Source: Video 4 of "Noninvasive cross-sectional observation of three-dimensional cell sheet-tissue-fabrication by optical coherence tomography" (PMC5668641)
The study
The authors grow cells as sheets on temperature-responsive dishes, release the sheets by cooling, transfer or layer them on polystyrene dishes, and use optical coherence tomography (OCT) to view them in cross-section without damage. They look at sheet attachment and at the beating of cardiac sheets.

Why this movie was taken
It is part of the analysis of beating. It shows a neonatal rat cardiac cell sheet just after transfer onto a polystyrene culture dish, as a single cross-sectional view. Grey is the OCT signal. Green is a computed overlay, not a fluorescent dye: it marks places in the sheet where the correlation of OCT signals 90 ms apart falls below a set level, which the authors count as beating. OCT recording was at 32 frames per second; the movie plays at real-time speed. Resolution is about 9 µm vertically and 20 µm horizontally. The frames shown have no clock, scale bar or labels.

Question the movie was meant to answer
Where in the cross-section of the sheet is beating detected, and how, if at all, does this change over time?

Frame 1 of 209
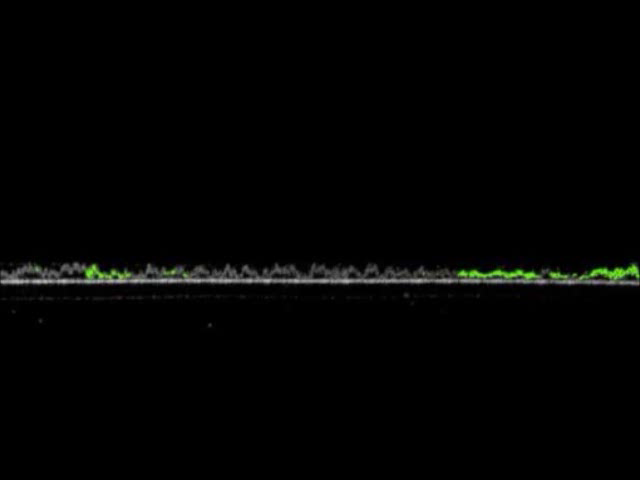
This is a living sheet of neonatal rat heart cells, mostly cardiomyocytes with some fibroblasts, lying on the bright line of the dish surface. In such cultures, spontaneously active cells fire action potentials, gap junctions pass them to neighbours, and calcium release makes the myofibrils shorten, so a well-coupled sheet beats together. Release by cooling spares cell-cell junctions and the underlying matrix, which can re-adhere the sheet to a new dish. The movie asks which parts move soon after transfer, and whether that pattern changes.

The sheet is probably only partly attached: much of it is thrown into small ridges, and dark gaps separate it from the dish in places, as under the raised end in the close-up. Wrinkling would be expected if cytoskeletal tension shrank the sheet once it was freed, though handling could also fold it.

The beating overlay is patchy. It covers a long, mostly thin stretch at one end of the section and smaller patches toward the other, while most of the ridged middle is unmarked. That middle may be quiescent, poorly coupled or simply between beats. The overlay reports motion within 90 ms, so marked cells may be contracting or merely pulled by neighbours; one frame cannot tell.

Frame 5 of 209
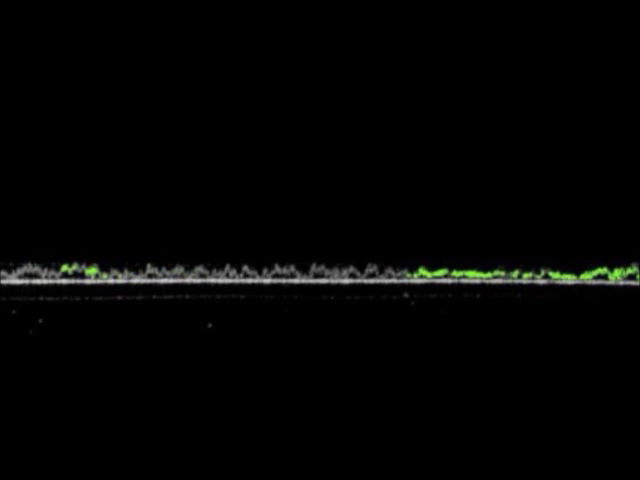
Motion is spreading through the sheet from its thin, active end into the edge of the ridged middle. The boundary of the beating overlay first jumps inward by one short stretch and pauses. It then reaches an isolated ridge, and the gap behind that ridge fills. This border tissue was therefore still only temporarily at the start, and it is at least mechanically joined to the active end.

In well-coupled neonatal rat cultures, excitation travels at roughly centimetres to tens of centimetres per second, usually too fast to follow in steps like these. The stepwise advance is probably contracting cells progressively tugging slack, folded tissue, or motion crossing the detection threshold at different times. Slow conduction through poorly coupled cells is also possible, and the 90 ms comparison blurs timing.

At the opposite end, one ridge starts moving while patches closer to the middle fade, so activity there is changing separately. Most of the ridged middle remains unmarked.

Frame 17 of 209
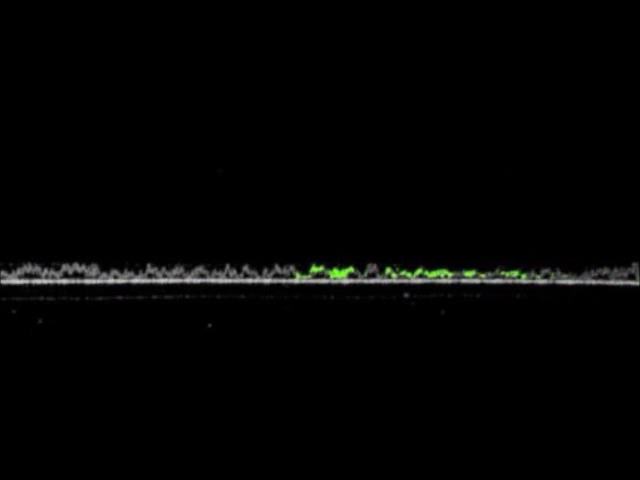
Contraction is now crossing the sheet as a travelling wave. Its front moves from the thin end into the ridged middle unevenly: it creeps over the first border ridges, jumps across a dense block of tissue within about two frames, then advances ridge by ridge. Meanwhile the starting end falls still from the outside inward. The newly moving ridges were therefore between beats, not permanently quiescent.

Ordered spread over many ridges fits excitation passing cell to cell through surviving gap junctions, each region contracting and then relaxing, although neighbours could still be pulling some ridges passively. The wave is slow. An OCT instrument of the same stated resolution scans at most 14 mm across [PMC5343287]; even at that width, the front here averages only about 0.6 cm/s, if movie frames match OCT frames, against roughly 13 cm/s in healthy neonatal rat monolayers [PMC5644204]. Coupling or excitability is probably reduced after transfer.

One ridge moves briefly and stills while thin tissue behind it is still moving, so motion lasts for different times locally. The opposite end has gone quiet; its earlier shifting patches, which I called separate activity, were perhaps the tail of a preceding wave in the same direction.

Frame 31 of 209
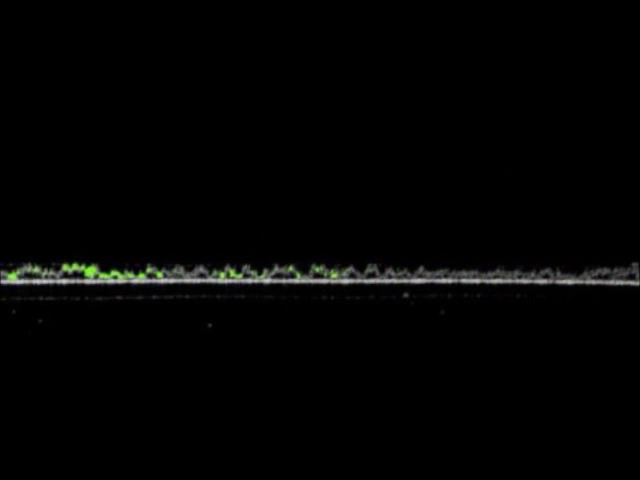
The contraction wave has now run the length of the section: its front crosses the remaining ridged middle and reaches the thick, raised end opposite, while the thin end where it began falls almost silent. Excitation can evidently still pass through the folds, so transfer has not left the middle electrically dead. The raised end lights up almost at once after slower progress through the ridges. It may be pulled as a loosely attached unit, or excited by a path outside this section.

Behind the front, motion splits into two bands separated by still ridges, and the second band follows in the same direction. Because the overlay marks any displacement, the bands are probably shortening and then relaxation, with a brief held contraction between; a closely following second wave is less likely. The ridge I described as moving briefly and stilling moved again, so it perhaps showed both phases rather than a shorter beat. The wave's arrival here supports reading the opening patches as a preceding beat's tail.

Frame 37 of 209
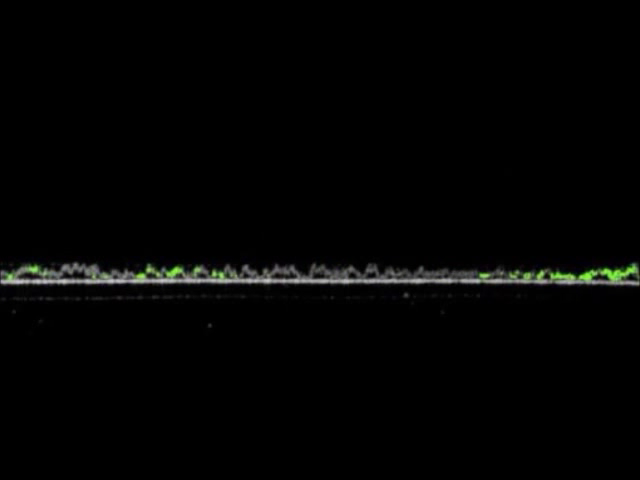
The sheet is starting another beat from the same side. The end that fell quiet moves again, first at its outermost edge, then within a frame along its whole raised, partly detached length and the low tissue at its foot. The front holds there briefly before scattered patches appear farther inward in the thin stretch. Excitation probably enters from a pacemaking region at or beyond this edge. The pause could reflect delayed conduction, or adhesion to the dish holding displacement below threshold.

At the opposite end, the previous beat is finishing. The large ridge stays in motion, then stills, while the second band keeps moving into the ridges behind it, as expected if relaxation trails shortening.

The new beat thus begins before the last has cleared the section, rebuilding the opening pattern: an active end, a still middle and residual patches opposite. That strengthens the view that those patches were a preceding beat's tail. The new front has not yet come as far inward as in the first frame, so the repeat must be somewhat longer than 36 frames; one cycle cannot establish regularity.

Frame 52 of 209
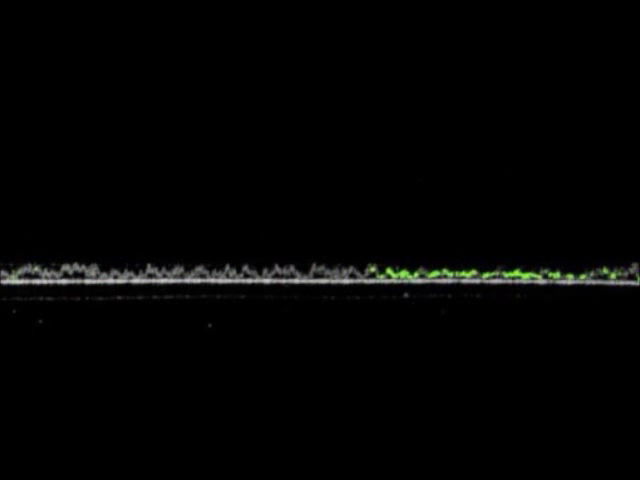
The second beat is following the first one's route. After a weak, halting start, contraction sweeps quickly through the thin stretch, then slows sharply as it enters the ridged middle. Excitation may have farther to go along folded tissue than the flat distance suggests; weaker coupling or delayed visible motion there could also contribute. At the border, one peaked ridge moves and then stills while thin tissue on both sides keeps moving. It lies nearer the thin stretch than the ridge I described in the first beat, which is only now beginning to move, and it too paused briefly during that beat. Stop-and-go motion is therefore a repeatable feature of several folds, perhaps set by how each is loaded or attached.

At the opposite end, the large ridge moves again and quiets, completing the trailing band and supporting relaxation after shortening. The starting end now also grows quiet.

The border ridges joined at about frame 5 and are recruited again at about frame 47, so the repeat is roughly 40 frames or slightly more.

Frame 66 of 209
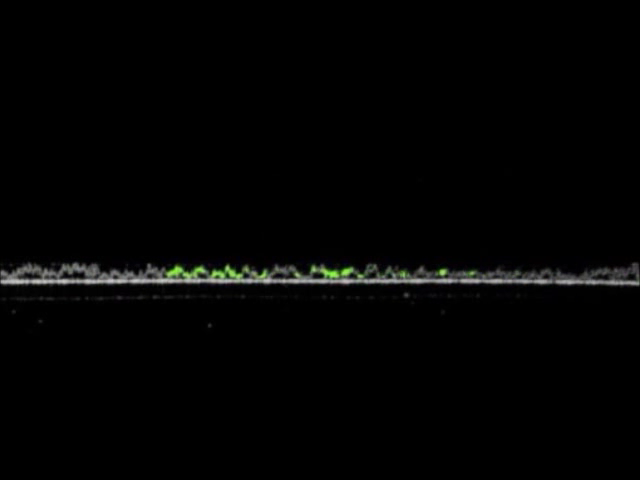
The second beat is now carrying contraction through the ridged middle, while the thin stretch behind it falls still from the starting end inward, leaving only small residual patches. The front moves slowly through the first ridges, then faster through the deeper ones. Folding alone therefore does not explain the slowdown I described at the border. Locally weaker coupling, or a larger load of tissue to excite there, is a better guess, although delayed visible motion could mimic it.

Motion again splits into a leading and a trailing band with still ridges between. In the close-up, the slope and valley beside an arched ridge move, quiet, then begin moving faintly again, which supports shortening followed by relaxation within one beat. The low tissue on the arch's other side moves throughout, so its two phases probably overlap, or its neighbours keep pulling it. The thick raised end has not yet joined in, so this beat has not crossed the section.

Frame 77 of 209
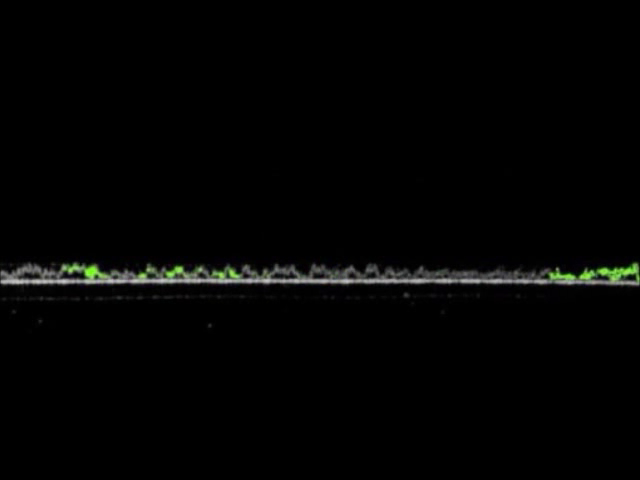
The sheet has started a third beat before the second has crossed it. Tissue at the starting end rests, then its raised, partly detached part moves almost as a unit, and within moments the adjoining low tissue joins. The front then sits at the inner limit of that low tissue, where the second beat's front also held. The pause therefore looks like a fixed local property, such as weak coupling or firmer adhesion beyond that point, rather than a chance failure of one beat. Onsets are now roughly 40 frames apart, supporting a steady pacemaking source at or beyond this edge.

Meanwhile the second beat's front crosses the low tissue beyond the deep ridges, pauses at the inner edge of the thick opposite end, then recruits only its nearest part. This gradual entry weakens my idea that this end is pulled as a unit; extra tissue to excite or move may slow it.

Behind the front, a ridge moves, largely stills and moves again as the trailing band arrives, again fitting shortening followed by relaxation.

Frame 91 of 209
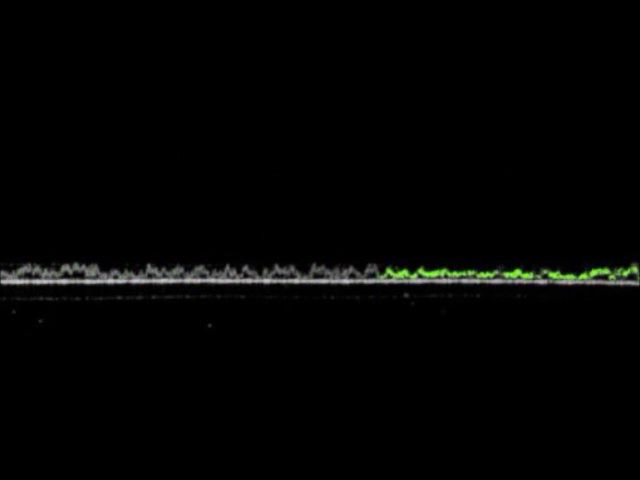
The third beat is carrying contraction through the thin stretch to the border of the ridged middle. After a quick start, the front briefly hesitates among scattered patches, then advances and begins to slow near the first ridges, as before. At the border, a peaked ridge and tissue beyond it move before the valley between them joins. The valley probably moves less at first; excitation need not have skipped it. Arrival roughly 42 frames after the second beat's again supports a regular pacemaking source feeding the same route.

The second beat has finished weakly at the opposite end. Its large ridge moves, eases and moves again before stilling, consistent with shortening then relaxation. In the thick end beyond, motion passes outward in order: first the nearer arch, then a small patch farther out, then only a faint trace close to the edge. The first beat engaged that end almost at once and strongly. The outward order suggests that the second beat still conducts there but produces small displacement, or fades as it goes. With no strong tail remaining, the ridged middle and opposite end are now quiet together.

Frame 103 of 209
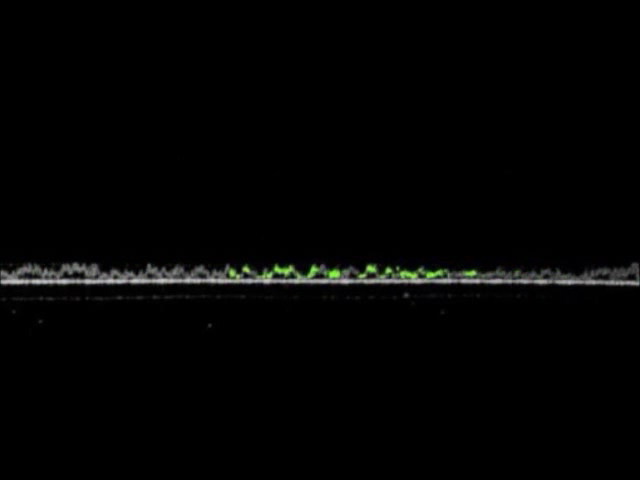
The third beat is now well inside the ridged middle. Its front crawls over the first border ridges, then recruits several deeper ridges in quick succession, while the starting end falls still, leaving the thin stretch with a shrinking set of patches. This repeats the second beat's slow-then-fast passage, so the border delay is probably a stable property of the tissue, such as sparse coupling or a larger electrical load. Alternatively, the wave may curve through the sheet outside this section and meet the deeper ridges broadside, which would make it only look faster here.

In the close-up, a dense block of tissue starts almost as a unit, then the neighbouring crest, then the valley beyond. The crest's near side quiets first, so stilling follows the order of recruitment, as a passing contraction would produce. The valley floor, lying on the dish, moves only briefly, perhaps because adhesion limits its displacement.

A narrow still gap also travels behind the front, again fitting shortening followed by relaxation.

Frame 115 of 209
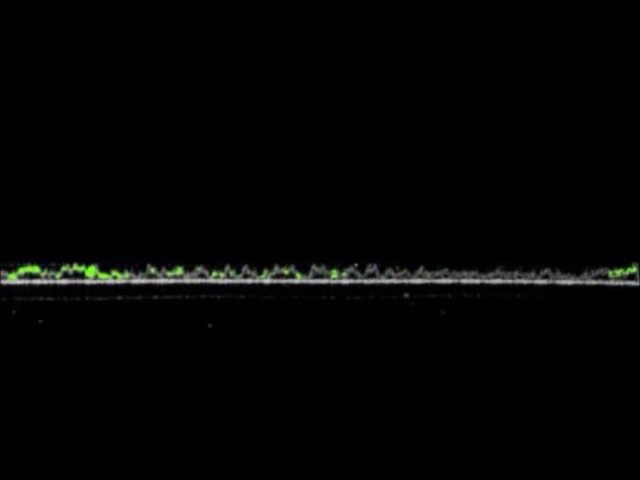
The third beat has crossed the whole section and engages the thick opposite end strongly, as the first did and the second did not. That end can therefore still respond. Strong, weak, strong suggests alternation, perhaps because tissue that responds feebly to one beat recovers more fully for the next, but three beats cannot establish it.

The front runs through the last ridges, hesitates in the low tissue beyond, then the dense ridge and much of the thick end move almost together. A small patch near its outer edge stirs just before the dense ridge does. That favours excitation also arriving by a path outside this section over simple pulling from the inner side, though slack transmitted through the fold could mimic it.

Behind the front, the trailing band breaks into small patches, as expected if relaxation is weaker or less synchronous.

At the starting end, a fourth beat now begins, about 40 frames after the third, so the source stays regular and each wave needs nearly a full cycle to cross.

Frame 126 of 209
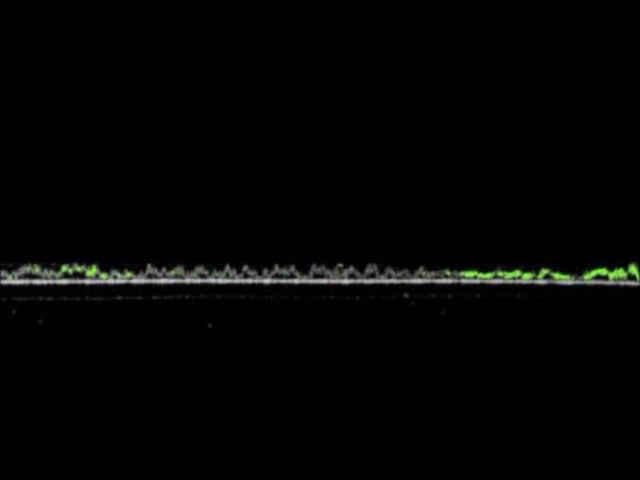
The fourth beat is sweeping along the usual route: it engages the whole raised starting end, holds briefly beside it, jumps inward past the small ridge, then creeps partway along the thin stretch, still well short of the ridged border. The third beat also hesitated here. This tissue is flat, so folding is not needed for a delay; locally reduced coupling, or motion near the detection threshold, is more likely. It is a separate slow site from the border itself.

In the close-up, the arch moves along its length, partly eases near its crest, then moves fully again, probably shortening passing into relaxation with little hold between. The low tissue at its inner foot stills while both sides move; contact with the dish may restrain it, or it may be between phases.

Meanwhile, the third beat is finishing opposite. The dense ridge and thick end fall still almost together, then the trailing band moves the dense ridge again before faint patches stir farther out. Relaxation thus appears more sequential and weaker than the onset there. Between the two beats, the ridged middle rests, consistent with recovery before its next excitation.

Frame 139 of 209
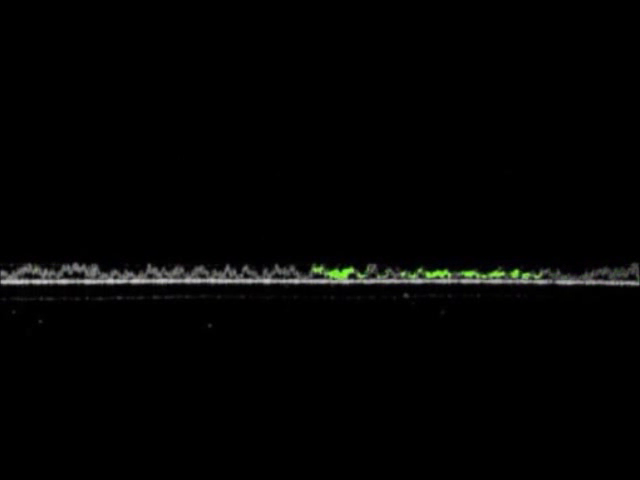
The fourth beat is now a contraction wave confined to the middle of the section. The third beat's last patches fade from the outer edge of the opposite end, leaving both ends at rest as the front moves into the ridges. It advances through the border tissue, almost stalls at one peaked ridge, then quickly recruits the next ridges. This resembles the third beat's slow-then-fast passage and again points to a stable local feature, such as weak coupling or a sudden electrical load, though a route outside this section remains possible.

In the close-up, the raised starting end falls still from its outermost peak inward, as expected if relaxation finishes in the order of excitation. The low tissue at the arch's inner foot moves again and is among the last to quiet, so it was probably between phases rather than simply restrained by the dish.

The peaked ridge stills while tissue on both sides moves, opening the gap that probably separates shortening from relaxation. Whether this beat engages the far end weakly will test the suggested alternation.

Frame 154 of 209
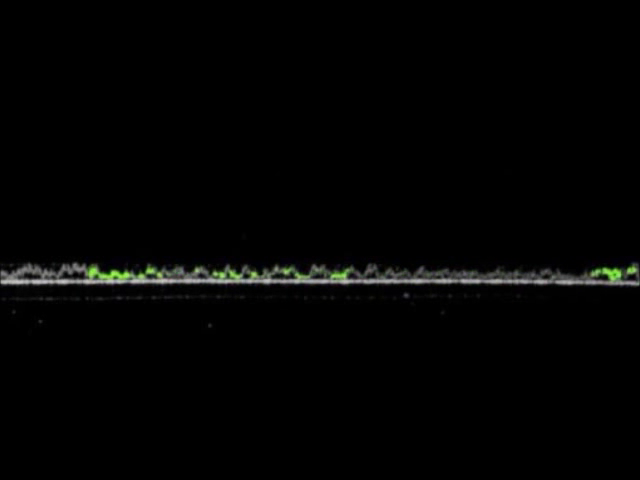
The fourth beat has run through the deeper ridges to the inner edge of the thick opposite end, as the starting end begins a fifth, again moving its raised part almost as a unit. Onsets remain about 40 frames apart, so one regular source probably still drives this route. The front speeds up after its stall at the border, slows near the last ridges, then crosses the low tissue quickly, so the delays are local rather than a general slowing.

In the close-up, the arch moves, stills and moves again before quieting, and the neighbouring crest does the same slightly later. The still interval passes between them in the direction of the front, the clearest support yet for shortening followed by relaxation. The valley between them moves in both phases, more strongly in the second, which weakens my suggestion that adhesion allows it only brief motion.

The thick end beyond remains quiet, so alternation is still untested.

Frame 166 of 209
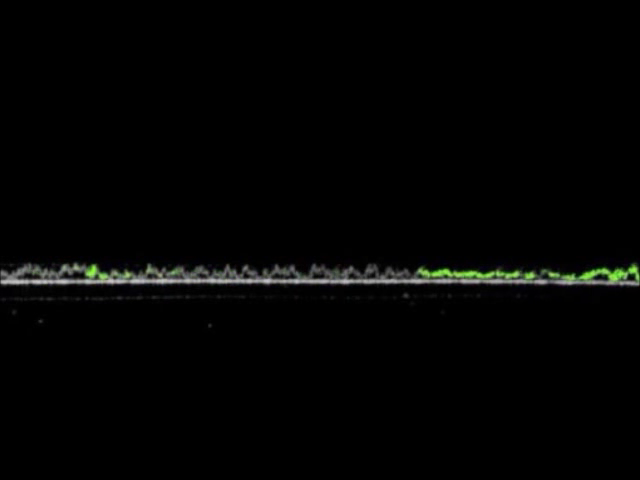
The fourth beat has reached the thick opposite end but engages it only in part, while the fifth sweeps through the thin stretch. Motion enters that end from its inner side and passes outward as a narrow band, shrinking to a small patch before fading. Strong, weak, strong, weak now fits beat-to-beat alternation better, as if tissue there recovers incompletely after a strong response, but four beats remain few and weaker loading could look the same. This outward passage also needs no route outside the section, at least for this beat.

The dense ridge moves, stills as the band passes beyond it, then moves again, repeating the shortening-then-relaxation pattern.

The fifth beat pauses midway along the thin stretch, then regains pace and reaches the ridged border. In the close-up, separate spots near that border move before the tissue between joins, probably because displacement crosses threshold unevenly. The deeper ridges are quiet again, ready for this wave.

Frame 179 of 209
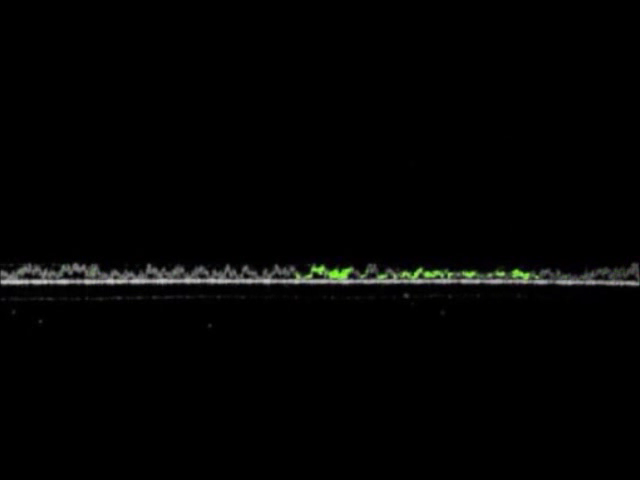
The fifth beat is now a contraction wave confined to the middle of the section. Its front creeps over the border, speeds up through the first peaked ridges, holds briefly at a dense fold, then quickly takes the ridge and low tissue beyond. A slow border followed by faster, uneven progress now recurs in several beats, favouring fixed local differences in coupling or electrical load. The peaked ridge then stills while tissue on both sides moves, the gap expected between shortening and relaxation.

At the opposite end, the fourth beat finishes: the dense ridge quiets as faint patches appear farther out, then all motion stops. If these are relaxation, that tissue did respond, so weak beats there may reflect small displacement rather than conduction block; passive pulling could look similar.

In the close-up, the outermost peak stills first, but the arch's inner slope quiets before tissue nearer the edge. Local loading therefore probably alters the outside-in order I described.

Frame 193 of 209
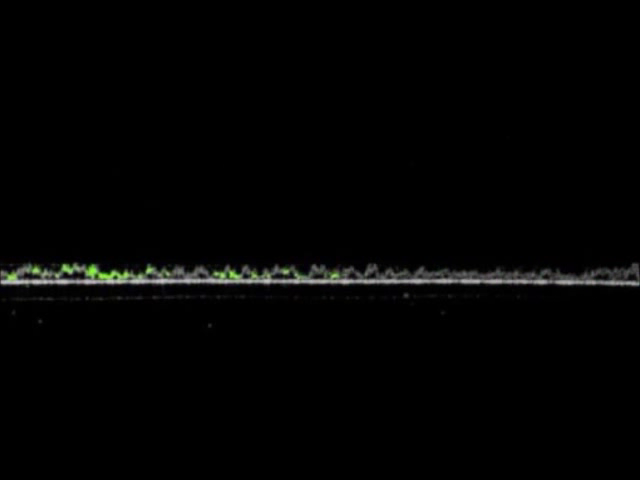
The fifth beat has crossed the ridged middle and now engages the thick opposite end. Its front passes steadily through the deeper ridges, then the dense ridge and patches out to the section's edge move almost together. This differs from the fourth beat's narrow outward passage and resembles the third's abrupt arrival. It again suggests excitation partly from outside the section, or slack tissue being pulled. The engagement looks stronger than on the second and fourth beats, fitting alternation, although it has only begun.

In the close-up, a raised arch moves, stills and begins moving again about ten frames after it first moved, roughly a quarter of a cycle. The dense tissue before it resumes first, and the tissue beyond resumes with the arch but outlasts it. Shortening and relaxation therefore probably both travel with the wave, separated by a brief hold.

The starting end and thin stretch now rest. No sixth beat has started there, as expected if the source keeps its roughly 40-frame rhythm, which makes the next onset due about now.

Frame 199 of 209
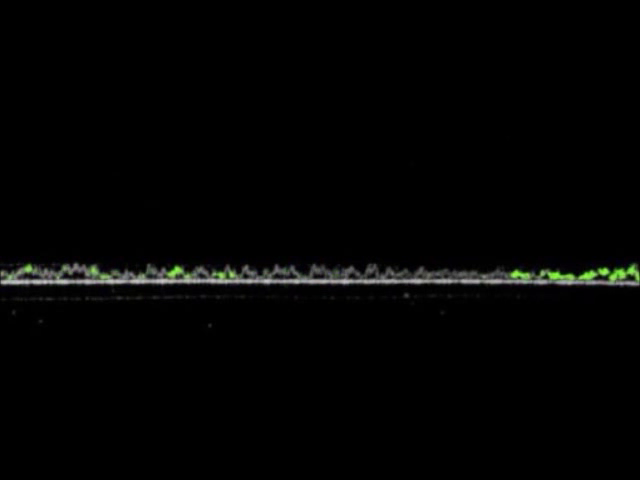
The sheet has begun a sixth beat on schedule, about 40 frames after the fifth, so a regular pacemaking source at or beyond the starting end still best explains the rhythm. In the close-up, two separate parts of the raised tissue move first, nearly the whole raised part follows at once, then the low tissue at its inner foot. Excitation probably reaches this region almost broadside, or detached tissue moves as a unit. The front holds briefly at the inner limit of that low tissue, then appears beyond a less active stretch, much as in the fourth beat.

Opposite, the fifth beat engages the thick end broadly, together with part of the dense ridge, before both quiet within a few frames. Strong engagement on the first, third and fifth beats but weak on the second and fourth makes alternation more convincing. Alternating calcium release or incomplete electrical recovery could cause it; motion alone cannot distinguish them.

In the middle, the trailing band shrinks toward the opposite end, fitting relaxation behind the front.

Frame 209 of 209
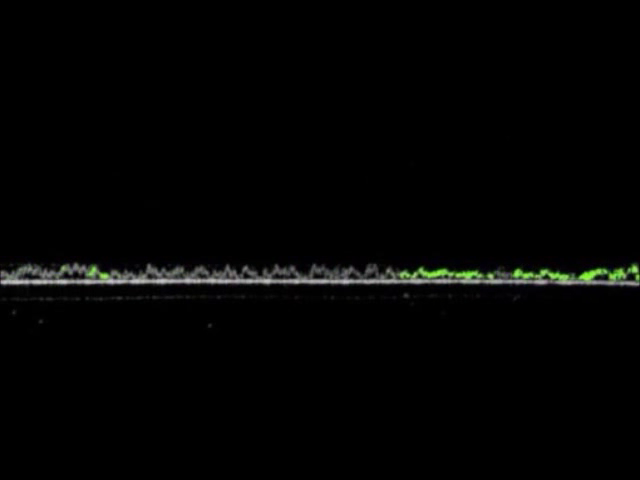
The sixth beat is repeating the usual route as the movie ends. Contraction lingers partway along the thin stretch, where earlier beats also hesitated, sweeps through the rest in a few frames, then slows as it meets the ridged border, again pointing to fixed local delays. In the close-up, one spot near the border stirs faintly before the tissue between joins, as in the fifth beat, so it probably crosses the motion threshold early rather than being excited out of order. The raised starting end is still moving, but still gaps open within it and later farther inward, perhaps the first shift from shortening to relaxation.

Opposite, the fifth beat's trailing band moves the dense ridge again with faint patches farther out; the patches fade while the ridge is still moving weakly at the end: probably relaxation following strong engagement. The sixth beat never reaches that end, so alternation stays suggestive.

Overall, nearly the whole section moves at some point, but never all at once. The sheet remains excitable and connected after transfer, driven by a regular source, with apparently slow, uneven spread. Motion alone cannot separate active shortening from pulling.

